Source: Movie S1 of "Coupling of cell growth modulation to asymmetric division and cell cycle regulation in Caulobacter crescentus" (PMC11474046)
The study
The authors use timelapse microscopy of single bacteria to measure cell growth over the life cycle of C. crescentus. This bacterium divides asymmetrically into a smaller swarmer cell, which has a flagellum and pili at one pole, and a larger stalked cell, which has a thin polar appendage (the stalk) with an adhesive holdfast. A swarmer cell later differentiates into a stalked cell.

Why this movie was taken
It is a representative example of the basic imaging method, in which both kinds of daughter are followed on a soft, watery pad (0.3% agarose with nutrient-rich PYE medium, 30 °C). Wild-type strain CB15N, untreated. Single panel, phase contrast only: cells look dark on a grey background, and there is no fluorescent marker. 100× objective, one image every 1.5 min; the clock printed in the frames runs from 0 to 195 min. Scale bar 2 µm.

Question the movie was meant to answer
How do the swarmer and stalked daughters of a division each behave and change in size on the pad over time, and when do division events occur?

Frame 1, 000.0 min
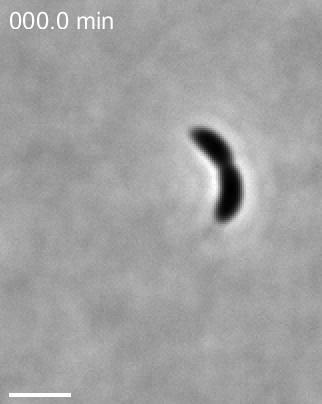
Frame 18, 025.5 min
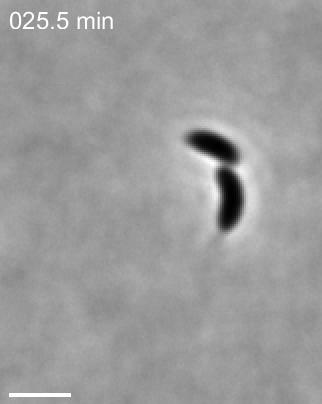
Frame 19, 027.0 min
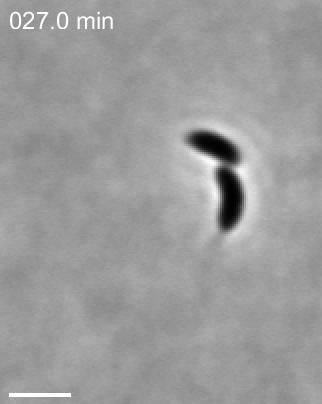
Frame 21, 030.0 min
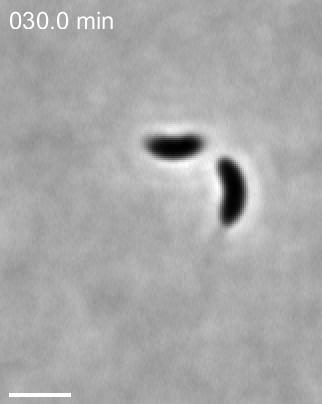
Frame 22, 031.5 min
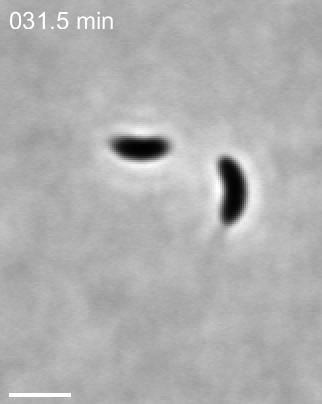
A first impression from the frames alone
Growth may slow around cell separation in both daughters. Frames: the summed length of the two halves rises from about 3.5 to 4.1 µm in the 25.5 min before separation. It then rises only from about 4.1 to 4.2-4.3 µm by 42 min, so relative elongation seems to fall from roughly 0.6 to 0.3% per min. The stalked daughter later elongates at about 0.5% per min. Known: newborn swarmers are in G1 and stalked newborns restart replication soon. Inference: growth rate may be coupled to cell-cycle stage and dip around birth in both daughters, more lastingly in the swarmer, for example through (p)ppGpp/SpoT or another G1 signal, or because septal synthesis has ended. Blunting of the new poles and hinge overlap could mimic part of the change, and each step is near the measurement limit.

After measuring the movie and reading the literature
Growth dip around division: already the paper's finding
The claimed halving of growth as two bacteria separate is not seen when this division is measured frame by frame, and the idea behind it, a slow-growth phase early in the life of newborn cells and strongest in swarmers, is what the source paper already reports from hundreds of cells.

A Caulobacter mother divides into a motile swarmer, which waits in G1 before copying its DNA, and a stalked cell, which starts copying almost at once. The first reader thought growth halved as the pair separated in Movie S1 and guessed a G1-linked dip. What cannot be tested comes first: this movie carries no marker for replication, septum or (p)ppGpp, so it shows sizes only, and the window contains one division.

In that division the halving is absent. Summed length grows at 0.41±0.02 %/min before release and 0.42±0.05 to 0.45±0.04 after; summed area goes from 0.38 to 0.51. Synthetic cells stretched at 0.3 and 0.6 %/min, with noise, blur and shifts added, are read as 0.25 and 0.46 in length, so a halving would have been seen. Area is less secure: its size depends on the outline cut-off, and at release the image softens and area jumps 6-7% in 4.5 min.

Six divisions in Movies S1 and S2 could be compared before and after release in the stalked half. Area growth falls in none and is higher after in five. Length disagrees: it falls in three, all in S2, once clearly (0.55 to 0.39), and rises in three. The S2 falls speak for the first reader, but the disagreement with area suggests bending and reshaping poles rather than a change in growth; that is inference. No division shows both measures falling.

Newborn swarmers give modest support for a later dip. One of two followed in S2 is strongly slow, 0.20 then 0.11 %/min, recovering to 0.52; the other rises from 0.40 to 0.52. In Movie S1 the swarmer has a trough, but its stalked sister dips in the same frames, and in S3 both cells slow together, so neither is clean evidence.

The idea is the paper's main conclusion. Fig. 1E shows the swarmer dip, Fig. 2 links it to G1 length, and Fig. 3D-E shows both daughters slowing from about cytokinesis, before they part. Fig. 4 and Fig. S3 show that spoT loss makes the dip shallower without removing it, so (p)ppGpp accentuates and does not cause it; Fig. S4C repeats the dip on firmer pads. The link to G1 is a correlation and the authors leave the mechanism open. The nearest other study opened followed stalked cells and reports exponential length growth with both halves growing equally.

Seen: no halving in this division, an optical step at release, one strong swarmer dip. Not tested by me: G1, SpoT, septal synthesis. The observation fails; its interpretation is largely right, corrected on (p)ppGpp, and already published in this paper.

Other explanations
Optical step at release. For: edge steepness is lower after release in 6 of 6 divisions, but clearly only in S1 division 1 (0.174 to 0.160) and S2 bottom 2 (0.176 to 0.167); the other four change by 0.001-0.005. Against: area also rises in divisions with almost no step (S1 division 2, S2 top 2). Explains part of S1 division 1; about 80%.
Dip already under way before frame 1. For: S1 stalked-half area is 0.31-0.36 before and 0.51-0.70 after in 2 of 2 divisions; the paper starts the dip at cytokinesis. Against: length in S2 goes the other way in 3 of 4, and no cytokinesis marker is present. About 40%.
Septal synthesis ends / new poles round off. For: could explain length falling while area does not in S2. Against: length rises in 3 of 6. Untested without a septal marker; about 25% as contributor to length changes, 10% as cause of the paper's dip, whose minimum comes later.
Field-wide change in focus or conditions. For: S1 swarmer and stalked cells dip together in frames 47-55 (0.33, 0.42) and S3 cells slow together. Against: does not explain the cell-type difference in the paper's cohort.

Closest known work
PMC11474046 (opened): the source paper, same idea in full with hundreds of cells, replication marker and spoT deletion. Nothing is left as new beyond length-versus-area measurements of six divisions, which disagree with each other.
PMC4894450 (passages opened): C. crescentus length grows exponentially over the cycle, stalked and swarmer halves of the predivisional cell at the same rate; stalked lineage only, no dip reported in the passages read.
PMC11996336 (abstract only available): model of non-exponential growth, says C. crescentus elongation rate rises during the cycle; no swarmer data there.
PMC8429850 (search abstract only, not opened): midcell elongation before division, relevant to the septal rival.

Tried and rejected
Correction to my first version: it said 1 of 3 S2 divisions drop; there are four, and length falls in three (one clearly), area in none. It also had only a noise-free control; a noisy one is now run.
Area alone at one cut-off: rejected, depends on cut-off. Splitting shallow constrictions by watershed: unreliable, per-half values used only when deeply constricted. First run on S2/S3 gave no output, redone. Movie S3 as marked replicate: rejected, both cells slow together (0.20 and 0.17 %/min, frames 65-80), and I did not score MipZ. The second S1 swarmer touched a neighbour and was not used before frame 105. Later S1 swarmers at frames 105-131 are short and noisy: length 0.12±0.07 then 0.35-0.39, and 0.12±0.14 then 0.61±0.07, partly consistent with slow newborns, but area is 0.39, 0.56, 0.37 in the first.

